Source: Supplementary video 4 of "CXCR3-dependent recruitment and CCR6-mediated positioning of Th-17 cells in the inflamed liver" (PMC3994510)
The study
The authors ask which molecules govern the recruitment and positioning of IL-17-secreting T cells in the liver, using human liver tissue and cells, and intravital microscopy of two mouse models of liver injury (acute concanavalin A, ConA, hepatitis and chronic CCl4 injury).

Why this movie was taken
It is the ConA recording with antibody block of IP-10 (CXCL10, a ligand of the chemokine receptor CXCR3); companion movies show ConA without the block, and CCl4 with and without it. C57BL/6 mice received ConA, blocking antibody 1 h after ConA, and about 8 h after ConA 5 million mouse Th17 cells generated in culture, infused intra-arterially. The Th17 cells carry the green dye CFSE; no other marker is described. Single panel of living liver, in which the paper follows cells in the hepatic sinusoids. Scale bar 100 µm. No clock is printed; frame interval and time after cell infusion are not stated.

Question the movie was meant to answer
How do infused Th17 cells behave in the sinusoids of a ConA-injured liver when IP-10 is blocked?

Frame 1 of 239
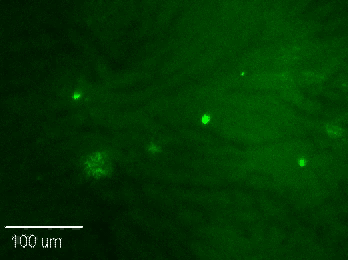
Infused Th17 cells are inside a living liver injured by ConA, where their fate depends on whether they stay in the sinusoids or pass through with the blood. Sinusoids are narrow, low-pressure capillaries, lined by fenestrated endothelium and running between plates of hepatocytes. A lymphocyte nearly fills one, so it can slow or lodge with little of the selectin rolling used in other vessels. In inflamed liver generally, interferon-γ induces endothelium and hepatocytes to make CXCR3 ligands. IP-10 held on the endothelium can signal through CXCR3 to activate integrins, which then grip ligands such as ICAM-1 and VCAM-1. Here antibody blocks IP-10, but CXCL9, another CXCR3 ligand, and the adhesion molecules are probably still available, so retention may be weakened rather than abolished.

At the start, a few CFSE-labelled cells lie scattered and separate. Three compact bodies, roughly 10 µm across, fit single lymphocytes; a smaller speck could be a fragment or a cell mostly out of plane, and the broad, hazy patches are probably deeper, defocused cells. The faint parenchymal glow is probably hepatocyte autofluorescence, and its dark streaks may be unlabelled sinusoids. One frame cannot tell whether these cells are adherent, crawling, physically trapped or passing through.

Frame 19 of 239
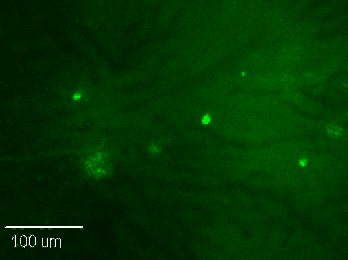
The labelled Th17 cells that were in view at the start are being held in place: the three compact cells keep their positions and their spacing, and the hazy, probably deeper ones stay put too. Flowing blood would have carried free cells away, so these are arrested, and none crawls a measurable distance. Integrin adhesion to sinusoidal endothelium, supported by CXCL9 or other signals left intact by the IP-10 block, could hold them. So could simple wedging in a narrow or injury-swollen sinusoid, and immobility alone cannot separate the two.

Other labelled cells are now arriving. One frame before the end, a blurred patch about 40 µm across brightens beside the arrested cell nearest the large hazy body, probably a cell passing deep in the tissue. At the end, a faint, gently curved streak about 140 µm long runs from that patch past the large hazy body. It is probably a labelled cell swept along a sinusoid fast enough to smear during one exposure, so that vessel is perfused. The order, deep patch then streak, hints that cells come up from a deeper vessel here, but one sequence cannot fix the direction and says nothing yet about the block.

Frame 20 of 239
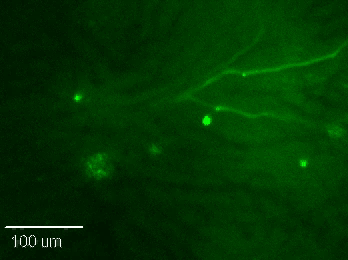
Several labelled Th17 cells are probably racing through a branching set of sinusoids while the arrested cells stay put. Three thin paths appear within one frame and join toward a common channel; the longest sharp one spans over 200 µm. Each is about as narrow as a sinusoid, which suits lymphocytes moving in single file and smearing during the exposure. A pulse of fluorescent plasma or debris is less likely, as it should fill the network more broadly. The common channel fades back toward the deep patch that brightened just before, so the junction is more likely an inflow vessel dividing than sinusoids converging on a central vein, though one frame cannot show direction.

The lower path has a new compact bright spot at its end nearest the junction, with only a faint continuation beyond, so a cell may have slowed or paused there. Whether it sticks is not yet clear. The small speck holds its place on or right beside one of the upper paths, so passing flow does not dislodge it. Transit and arrest thus coexist under IP-10 block, but their balance needs the control movie.

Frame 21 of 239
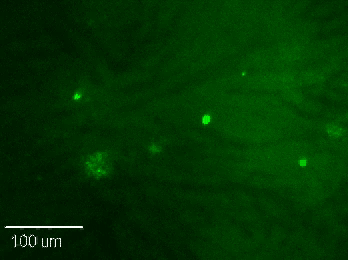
The passing Th17 cells have washed through without sticking: all three paths, and the compact spot on the lower one, are gone one frame later. The cell that seemed to pause near the junction was therefore not captured. It probably slowed at a bend or narrowing, or touched the endothelium too briefly for its integrins to lock on. In other vascular beds, endothelium-bound chemokine can activate integrins within a second or so, and losing IP-10 could make that step fail more often. Yet some cells would pass through without the block too, so this one escape cannot be credited to the antibody.

As the paths clear, a faint, broad haze brightens beyond the arrested cell at the far end of the field, on the side away from the junction. It is probably a cell leaving into deeper tissue. The order, deep patch, branching paths, then this far haze, favours flow outward from the junction. The arrested cells keep their mutual spacing, including the one about 20 µm from the lower path, and the small speck also remains. This passage has added no newly retained cell in view.

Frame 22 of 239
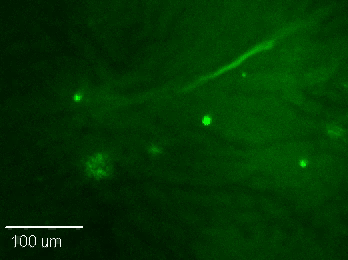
Another Th17 cell is probably being carried through a perfused sinusoid without stopping. A new streak, absent one frame earlier, has a bright stretch about 140 µm long and roughly a lymphocyte wide, with fainter extensions at both ends. It passes about 20 µm from the small speck, so this is probably the upper channel used two frames ago, and the earlier traffic did not plug it.

The bright stretch ends bluntly near the speck and fades gradually the other way. A cell smears brighter where it moves slowly or lies in focus, so it may have changed speed or depth along the vessel; the blunt end could equally mark where the exposure began or ended. The direction remains unreadable, and a second, deeper cell could explain the faint extensions.

The arrested cells and the speck keep their spacing. Repeated transit beside stable arrest would fit weakened capture under IP-10 block, but fast flow alone could produce it.

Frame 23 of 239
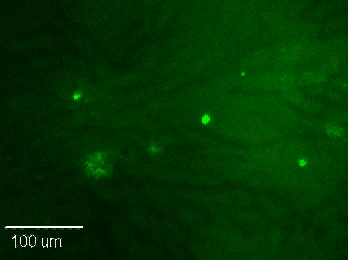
The passing Th17 cell has gone on without being captured: its streak has vanished within one frame, and no new compact cell sits along that channel or at the blunt end near the speck. Any slowing there was therefore brief and did not become firm arrest. Blood in mouse sinusoids generally moves at roughly one to a few hundred µm per second, so a cell drifting freely would cross this stretch in about a second. That fits a cell carried by flow rather than one crawling, which would take many minutes.

The three arrested cells, the hazy ones and the speck all shift by the same one or two µm, so they are moving with the liver, probably through breathing or pulse, and remain fixed to it. The split between stable arrest and uncaptured transit persists. Weak capture under IP-10 block remains possible, but the unblocked recording is needed to show it.

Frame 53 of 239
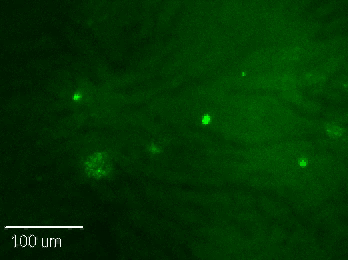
Th17 cells keep streaming through this part of the liver, and none of those seen is retained. Four strong streaks, 60 to 140 µm long, appear within nine frames, each gone by the next frame. They alternate between an upper branch and a middle one that runs right along the small speck, so both sinusoids stay open to cells. Once, the middle branch and a lower one light in the same frame; a few frames later a short, blunt body, about 27 µm long, sits at the junction, probably a slower cell, before the upper and middle branches faintly light again. A broad, deep haze then brightens beyond the far end, as after the first burst.

The three compact cells, the speck and the hazy patches keep their spacing through all this. Their hold fits firm adhesion that no longer needs fresh IP-10 signalling, but wedging would look the same. Effector T cells crawl along sinusoids in other liver studies, but with the frame interval unknown, this may be too short to show it.

Just before the streaks, a dim body about 10 µm long lies against the brightest arrested cell for one frame. It is probably a labelled cell or fragment slipping past, though a brief protrusion is possible.

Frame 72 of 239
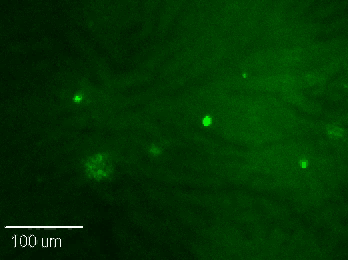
Th17 cells keep passing through the branching sinusoids without being retained, and their order now shows which way they go. A body on the upper branch advances about 20 µm in one frame and then disappears. A few frames later the middle branch carries a cell about 200 µm to the edge of view, while another on the upper branch advances over three frames by roughly 40 and then 25 µm. Both slow cells move away from the junction. So the sinusoids are probably fed from the deep vessel near the large hazy body and divide here.

The brightest passage follows on the lower branch: a blurred start in the deep patch sharpens, bends round the central arrested cell about 13 µm from its centre, and ends in a far, deep haze one frame later. It neither dislodges that cell nor adds to it. The upper branch lights faintly once more near the end.

The middle track skirts the small speck within several µm, so the speck probably lies at that sinusoid's wall. Repeated slow passage without capture means that slowing alone does not ensure arrest: weak chemokine signalling under IP-10 block could explain it, but so could cells with little adhesive capacity. The three compact cells only shift with the liver.

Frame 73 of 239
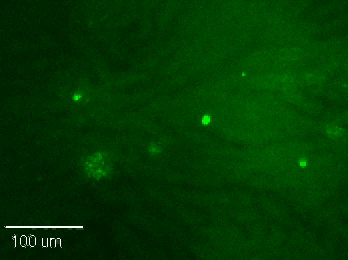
The arrested Th17 cells remain held in the liver, with no visible change in their behaviour. The three compact cells, the small speck and the hazy, probably deeper cells all shift together by about 2 µm and keep their spacing, which fits breathing or pulse moving the whole tissue rather than cells crawling or slipping along the sinusoids. Small changes in the outlines of the compact cells are near the resolution limit and do not show a change of cell shape.

No labelled cell is seen passing, and the channels used by the earlier traffic hold no newly captured cell. Labelled cells therefore probably arrive intermittently; an empty frame does not mean that flow has stopped, because unlabelled blood is invisible. A single quiet step adds nothing about whether IP-10 block weakens capture.

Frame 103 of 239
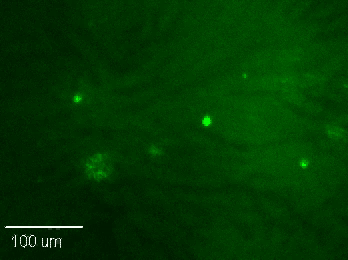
The arrested Th17 cells stay lodged for another thirty frames, while two more cells pass or pause without being kept. Early on, a dim compact body about 10 µm across appears near the deep feeding vessel, some 65 µm from the arrested cell nearest the large hazy body. It stays almost in place for two to three frames and is then gone. It probably touched endothelium or met slow flow without firm integrin adhesion, or slipped out of focus. A few frames later another cell enters: a faint streak runs from the deep patch to the junction in one frame, and a sharp one about 100 µm long fills the far part of the middle branch in the next. That again puts flow outward from the junction.

The three compact cells, the speck and the hazy cells share a shift of only 1-2 µm and keep their spacing. The compact cells also keep most of their CFSE signal. The dye is bound to proteins inside the cell and would largely escape if the membrane ruptured, so they are probably intact, though this does not show that they are active. The rest of the interval shows hardly any labelled traffic, so arrivals are sparse, and with so few cells the lack of new arrest cannot be attributed to IP-10 block.

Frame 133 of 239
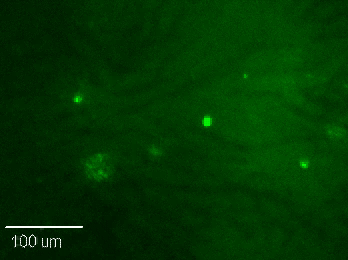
The arrested Th17 cells stay lodged through another thirty frames, and labelled cells still pass them. Partway through, a streak more than 200 µm long starts blurred at the deep patch, sharpens at the junction and bends round the central arrested cell about 15 µm from its centre, leaving that cell in place and no newcomer. Later, the approach to the junction lights first and the upper branch one frame afterwards, followed by a broad haze at the far side, so cells again move outward from the junction. Traffic is sparse, but these routes remain perfused.

The three compact cells and the speck move only with the liver, by a micrometre or two. Crawling lymphocytes usually also elongate and form a leading edge; these stay compact with no sustained change of outline, which fits stationary adhesion or wedging, though the resolution would hide fine protrusions.

The largest hazy body, 30-40 µm across and mottled, also keeps its size and place. That is too wide for one lymphocyte in focus, so it is probably a deeper cell blurred by overlying tissue, but a small clump of arrested cells is possible. Stable retention shows that IP-10 block does not release these cells, but does not show whether it reduced their initial capture.

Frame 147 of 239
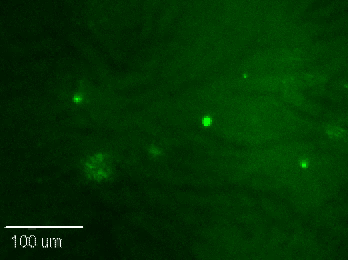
Labelled Th17 cells are still reaching this part of the liver, and two branches prove open within a few frames. A faint curved streak roughly 150 µm long first passes along the upper branch, about 25 µm from the small speck. Its weak signal suggests a cell that was fast, deep or lightly labelled. One frame before the end, a stronger streak follows the lower branch, bending past the central arrested cell at about 12 µm from its centre and fading on beyond it. Each is gone by the next frame, and no new compact cell remains.

The lower streak runs along nearly the same bent track as earlier ones beside that cell, so the central arrested cell lies close to a perfused sinusoid yet leaves it open. It may sit at the wall or in a neighbouring channel. Infused cells have not been fully cleared from the blood, though some may now be recirculating rather than arriving for the first time.

The three compact cells, the speck and the hazy bodies shift only with the liver and keep their spacing. Repeated uncaptured transit along the same routes could reflect weaker capture under IP-10 block, or simply wider, faster-flowing sinusoids that give cells little contact time with endothelium.

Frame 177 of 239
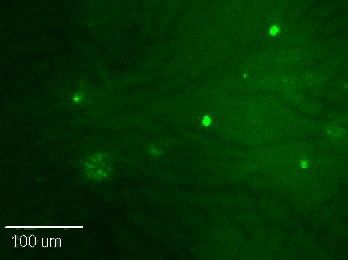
A labelled Th17 cell is newly captured in view for the first time, so IP-10 block does not abolish arrest here. Its landing takes one or two frames: the site is empty, then a streak from the junction along the upper branch ends in a bright double body about 20 µm long, and in the next frame one compact cell about 12 µm across sits at the far end. The double body is probably one cell pausing and then stepping on within the exposure. The cell then keeps its spacing from the older cells for the rest of the interval. So abrupt a stop, without visible crawling, suits rapid integrin adhesion, perhaps helped by CXCL9, or wedging in a narrow sinusoid.

Traffic is dense around this capture. Just before it, a slow compact cell advances 25-30 µm per frame from the junction past the speck and is not kept, so slow passage does not guarantee arrest. As the new cell lands, another streaks along the lower branch. Later passages use the middle branch twice, once turning off beside the speck. A blurred track about 70 µm long also joins the deep patch to the upper edge of the largest hazy body for one frame, so the deep vessel probably has a branch on that side too. The other arrested cells stay in place.

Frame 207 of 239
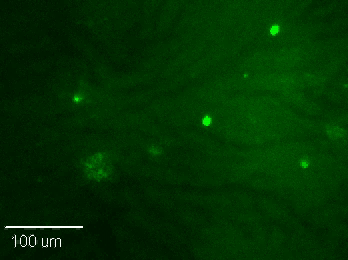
Another labelled Th17 cell pauses here without becoming firmly arrested. A dim, compact body about 10 µm across sits at the fork of the feeding channel, roughly 40 µm from the central arrested cell, in the same place for two successive frames, and is then gone. It may have touched endothelium too briefly for its integrins to lock on, as weaker chemokine signalling would predict, but a hesitation where flow divides would look the same.

Cells then use every route seen so far. The deep patch brightens, and one frame later a streak about 130 µm long runs from the upper edge of the largest hazy body to the edge of view, repeating the first sequence of the movie. Next the middle branch carries a cell past the speck, and the lower branch one that bends round the central arrested cell and fades near the next arrested cell downstream. Finally a strong streak on the upper branch passes close to the newly captured cell and fades on beyond it. That cell stays put, so its attachment withstands passing traffic and does not close the route.

The older compact cells, the speck and the hazy bodies also keep their spacing. Durable arrest and brief stops coexist under IP-10 block; their proportions need the unblocked movie.

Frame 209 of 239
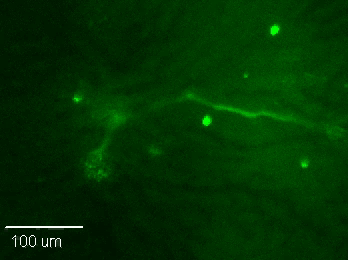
Labelled Th17 cells are probably swept through a long connected run of sinusoids on both sides of the deep feeding vessel. A path absent one frame earlier runs about 350 µm from the hazy cell at the far edge, past the central arrested cell at about 20 µm, to the upper edge of the largest hazy body. It is sharp for about 100 µm, then broadens into haze at the deep patch, and a second short arm joins that patch to the large body, as in the earlier blurred track.

The direction cannot be read from this frame alone. Earlier sequences ran outward from the deep patch, so two cells may have left it along different arms at once, rather than one cell covering the whole length. Several cells in file or a pulse of released dye remain possible. A brighter spot at the sharp bend could mark slowing there, a junction or the vessel turning in depth.

The arrested cells stay put. The two hazy bodies probably lie along or near this vessel, yet do not visibly block it. Such fast traffic suggests brief endothelial contact, which could limit capture with or without IP-10.

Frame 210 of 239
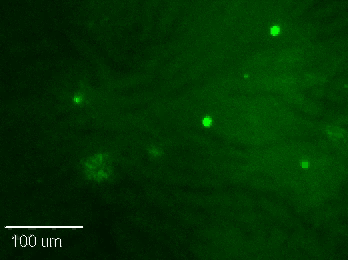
The Th17 cells have passed along the whole route without visible capture: the roughly 350 µm path clears within one frame. Nothing remains at the sharp bend, so the brighter spot there was at most a brief slowing, or just the vessel turning in depth. The patch beside the largest hazy body is also gone, and that body has not visibly grown, so no cell seems to have joined it, though a weak deep signal could be missed.

One trace remains downstream: a faint haze about 50 µm across brightens beyond the arrested cell nearest the far end, as after earlier bursts. It is probably a cell going deep, perhaps toward a collecting vein, which again fits flow outward from the deep patch, through these superficial sinusoids and down again. Otherwise the route is dark, which modestly favours cells over released dye, since small solutes would enter the space of Disse through the fenestrated endothelium and might persist there.

The four compact cells, including the recent arrival, the speck and the hazy bodies shift only about a micrometre with the liver. Firm arrest therefore persists near perfused vessels that retain nothing, and this one passage cannot show whether IP-10 block is the reason.

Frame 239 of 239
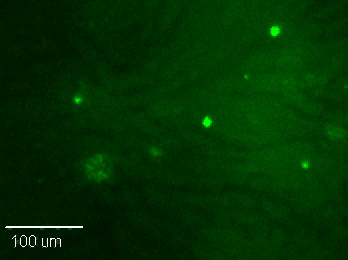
Labelled Th17 cells are still entering this part of the liver at the end of the recording, and those seen over this interval are not retained. A hazy patch about 35 µm wide brightens at the deep vessel beside the arrested cell nearest the large hazy body. One frame later a strong streak about 150 µm long runs up the upper branch to within about 10 µm of the recently captured cell, then clears.

The same order repeats later. The deep patch lights, and in the next frame a very bright, tapered body, roughly 40 µm long and over 15 µm at its widest, lies on the upper branch about 60 µm from both the central arrested cell and the speck. One frame after that a thin streak curves past the captured cell and turns away, followed by a faint haze at the far side. The body is too wide for one lymphocyte in a sinusoid, so two or more cells may be moving together, or one bright cell may have blurred while slowing. It probably travelled outward and left past the captured cell, which stayed in place.

The four compact cells, the speck and the hazy bodies hold their spacing. Under IP-10 block this field therefore shows stable arrest, one clear new capture and repeated uncaptured transit; whether capture is reduced needs the unblocked recording.

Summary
Th17 cells entering the ConA-injured liver either pass through the sinusoids with the blood or stop within them. Chemokine displayed on endothelium can activate lymphocyte integrins, but narrow sinusoids can also hold cells mechanically; CFSE cannot distinguish these. No clock is given, so times are frame numbers.

Three compact cells are already arrested at frame 1 and keep their spacing, within about 2-3 µm of tissue movement, through frame 239. Hazy bodies, probably deeper cells, and a small speck also stay. Labelled cells in transit appear in roughly 40 frames spread over the whole movie, most densely in frames 18-69 and 142-235 and sparsely in between (74-76, 80-81, 115, 124-126). They mostly clear by the next frame. Sequences repeat in one order: a deep patch near the large hazy body, a streak along an upper, middle or lower branch, then a deep haze at the far side (for example 18-21, 67-68, 80-81, 209-210, 233-236). Slow cells also move away from the junction (54-55, 59-61, 155-157). The field is therefore probably fed from a deep vessel that divides here. One cell lands at frames 160-161 and remains to the end. Others pause briefly (74-76, 186-187) and leave.

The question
The movie answers partly. With IP-10 blocked, Th17 cells can still arrest stably: three do so throughout, and a fourth lands at frame 160 and stays. Nearly all other visible passages end without capture. No retained cell crawls measurably. This fits capture that is possible but infrequent, perhaps supported by CXCL9, which rises with IP-10 in ConA-injured mouse liver (PMC4460118), by other signals or by wedging.

The unblocked ConA companion movie, at the same scale, shows about ten compact arrested cells in a field against three or four here, which is the direction expected if the block weakens retention. But labelled cells pass in nearly every frame there, against a minority of frames here, its field includes larger vessels, and most of its arrested cells were also present early. Only a few new cells settle there despite the heavier traffic. Fewer retained cells could therefore reflect fewer arrivals or a different field as well as weaker capture, and one movie of each cannot separate these. Nor can this movie show entry into tissue, because endothelium is unlabelled.

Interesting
First, passing cells repeatedly use the same few routes, and the lower branch bends round the central arrested cell about 12-13 µm from its centre (67, 115, 146, 196) without dislodging it. I am confident of the reuse and of the outward order, but not that the deep patch is a portal inlet or the far haze a collecting vein. Labelled plasma and fast imaging would measure direction, vessel width and capture per passage.

Second, slowing does not ensure arrest: cells advance slowly or pause and still leave (59-61, 74-76, 155-157, 186-187), whereas the one captured cell stops within one or two frames (160-161). Weak integrin activation under the block could explain the failures, or the stops could be mechanical. Blocking LFA-1 or VLA-4, and counting pauses per passage in both conditions, would test this.

Third, arrested cells stay compact and do not crawl measurably (1-239), while one compact cell in the unblocked ConA movie shifts about 80 µm over its first 23 frames. One mobile cell proves no effect of the block. The still cells may be firmly adherent, wedged or unfit after culture. A viability dye, labelled endothelium and several fields per condition would separate these.

